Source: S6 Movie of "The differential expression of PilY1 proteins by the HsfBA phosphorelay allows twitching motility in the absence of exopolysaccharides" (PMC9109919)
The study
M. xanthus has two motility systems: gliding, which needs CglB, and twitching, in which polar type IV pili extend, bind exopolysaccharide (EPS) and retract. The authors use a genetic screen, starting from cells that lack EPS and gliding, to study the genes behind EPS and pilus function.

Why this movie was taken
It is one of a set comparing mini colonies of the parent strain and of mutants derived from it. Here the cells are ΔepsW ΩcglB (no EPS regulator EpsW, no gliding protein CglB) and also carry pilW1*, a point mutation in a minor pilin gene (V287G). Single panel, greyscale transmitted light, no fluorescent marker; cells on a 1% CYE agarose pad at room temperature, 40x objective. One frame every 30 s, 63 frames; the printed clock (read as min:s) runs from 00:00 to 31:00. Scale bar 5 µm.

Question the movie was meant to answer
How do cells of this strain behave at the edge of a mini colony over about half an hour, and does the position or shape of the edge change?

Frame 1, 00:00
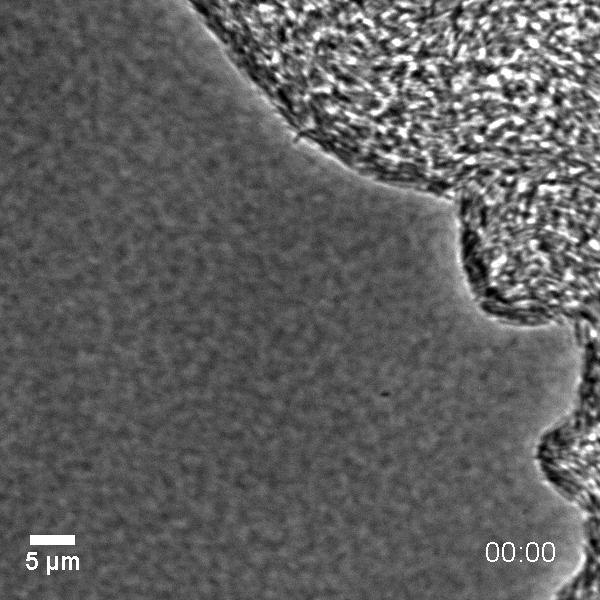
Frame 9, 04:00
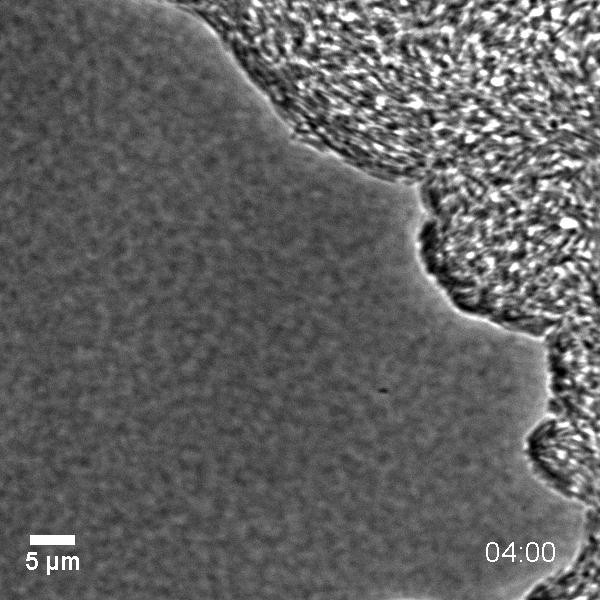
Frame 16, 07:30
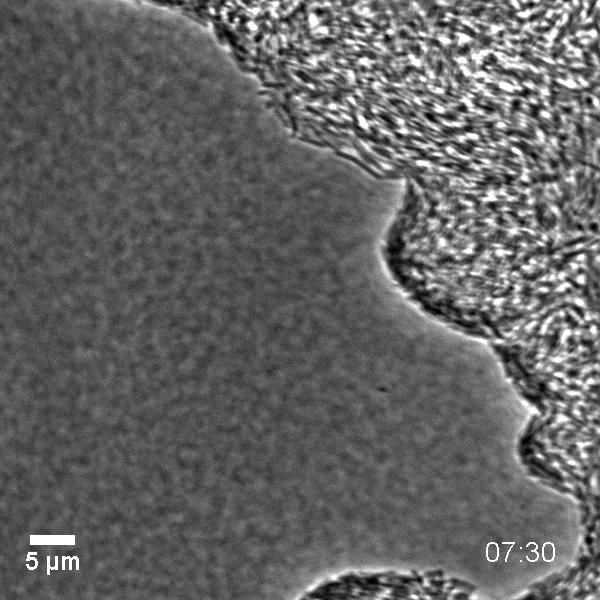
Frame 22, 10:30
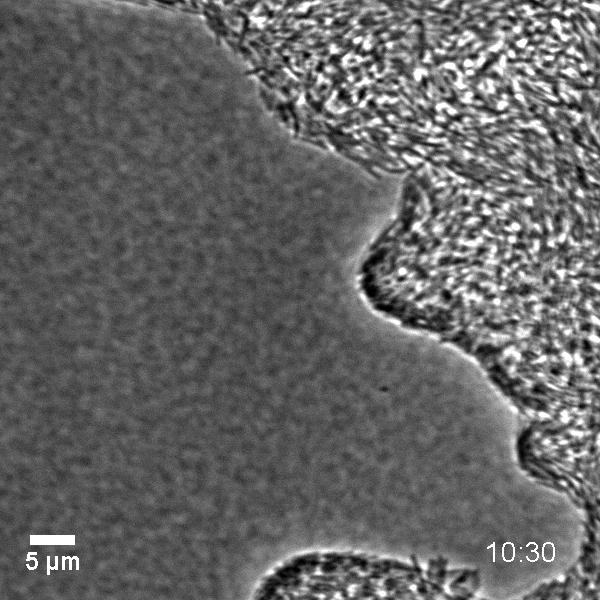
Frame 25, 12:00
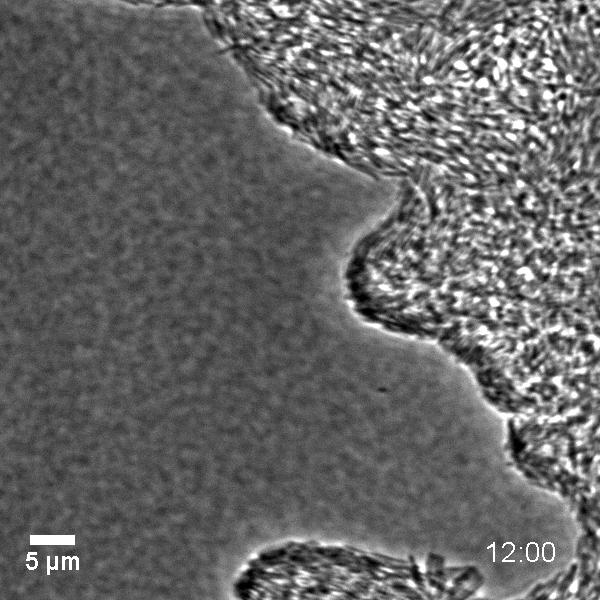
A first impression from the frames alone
Cells without EpsW and CglB spread as cohesive, lobed groups, with no clear escape of single cells. Frames: separate lobes push onto bare agar at about 1-3 µm/min while a fixed agar speck rules out drift, and neighbouring stretches of rim hardly move. Knowledge: without CglB, active movement should need type IV pili, and without EpsW pili should have little normal EPS to bind. The companion parent movie (from the notes) shifted by at most about 1.5 µm. Inference: the minor pilin change lets pili work against something other than normal EPS, such as neighbours, agar or another surface polymer, or it raises EPS. The background explains neither the cohesion nor the anchor.

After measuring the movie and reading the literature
Pilus mutants spread in lobes without normal slime
In one movie, Myxococcus cells lacking gliding and most of their usual sticky sugar still push out in lobes when a minor pilin gene is mutated, and the source paper already reports that such movement needs pili but not normal amounts of that sugar.

Myxococcus twitches by throwing out pili, catching exopolysaccharide (EPS) on neighbours or the surface, and pulling. The cells here lack the EPS regulator EpsW and the gliding protein CglB, so they should stay put. They also carry a mutation in the minor pilin PilW1, and they do not stay put.

The observation holds in the one movie of this strain. Over 31 minutes the covered area grew from 27% to 65% of the frame, while the agar speck moved no more than 0.6 µm on each axis. Movement is local: 20% of the edge advanced faster than 1 µm/min and 35% slower than 0.2 µm/min. '1-3 µm/min' fits active tips; the middle-lobe band averaged only 0.87 µm/min leftward. No piece separated onto outer agar in 0 of 63 frames, with a detector that found free cells in the pilA movie. Only the outer rim is coherent: behind it are voids with single cells and short chains.

The comparison movies mostly agree. Four of 4 suppressors spread in lobes and 0 of 2 controls do. The coherent rim is less general: pilY1.1* shed pieces in 24 of 63 frames. The parent seethes without net advance, its edge shifting by a median of 0.11 µm after drift correction; without PilA the interior is nearly frozen for the 5 minutes shown.

The movie shows movement, not its cause. The reader's inference, that pili pull on something other than normal EPS or that EPS is raised, is the paper's own question, and the paper chooses the first branch. It rebuilt pilW1*, made a clean deletion, showed that disrupting pilA abolishes swarming, and found dye binding near the ΔepsW level. It proposes that PilY1.3-capped pili bind a protein or nucleic acid and shows PilY1.3 is needed in two sister suppressors.

Gaps remain. The pilA test was in a gliding-competent strain on soft agar for 72 hours. PilY1.3 and BPS dependence were not tested in pilW1*. Residual EPS, about a tenth of wild type, was not removed genetically in any strain found. The anchor is therefore unidentified, and I call the interpretation partly supported.

The nearest paper is the source itself. What is left is the form of the advance. An earlier study found EPS-minus groups uncoordinated on plastic, so coherent lobes are mildly interesting, but one movie cannot tell pilus links from a water film. The main finding is real and already printed.

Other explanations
1. Restored EPS. Against: Trypan Blue stays near ΔepsW. For: the bar is slightly higher. About 10%.

2. Residual EPS (9-13%) is still the anchor and the changed pilus tip uses it better. Not excluded, no EPS-synthesis null found. About 20%.

3. BPS is the anchor. Against: ΔepsW ΩcglB ΔpilY1.1 ΩwzaB still spreads (S9 Fig); not tested in pilW1*. About 3%.

4. Passive spreading (growth, wet pad, flow) or stage drift. Against: speck motion at most 0.6 µm per axis; slow rim beside fast tips; parent edge median 0.11 µm after drift correction, 5th-95th percentile -1.1 to 1.1 µm. Pad wetness in single recordings cannot be measured. About 5%.

5. For the coherent rim only: a water meniscus rather than cell-cell adhesion holds it. Bright halo and smooth round tips, with single cells loose in inner voids, fit, but the halo may be purely optical. Pilus links between neighbours fit too. Cannot be separated here.

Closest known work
Nearest opened paper: PMC9109919 (source): same strain and movie, same conclusion of T4P-dependent, EPS-independent motility. Left over: only the description of coherent lobes and thinning voids.

PMC3016331 (opened, passages): EPS-minus piliated cells move on polystyrene in methylcellulose because pili bind the plastic; EPS-minus groups were uncoordinated there and not motile on 0.3% agar. Differs: no pilus-tip mutation, no coherent advance on agar.

PMC13190605 (opened, passages): cites Xue et al. 2022 that PilY1.3 enables motility without EPS.

PMC9108774 (opened, passages): conditional pilus mutants that make EPS; different question.

Abstract only: PMC7541494 (PilY1 and minor pilins prime the pilus), PMC4731782 (EPS-independent pilus motility of isolated cells in methylcellulose), PMC4671073 (EpsW regulates EPS).

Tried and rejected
A fine-scale isolated-cell detector flooded into the colony and counted dozens of false objects in every strain except pilA; discarded and replaced by the coarse-mask detector with positive controls. Masked phase correlation for drift was noisy and a centroid speck tracker was unstable; template matching was used. The pilA movie is a weak control: 11 frames, 5 min, no readable scale bar. The 'upper rim' row in a check mixes lobes and was not used. Searches on meniscus and non-EPS cohesion in Myxococcus gave no direct match. One call was empty.

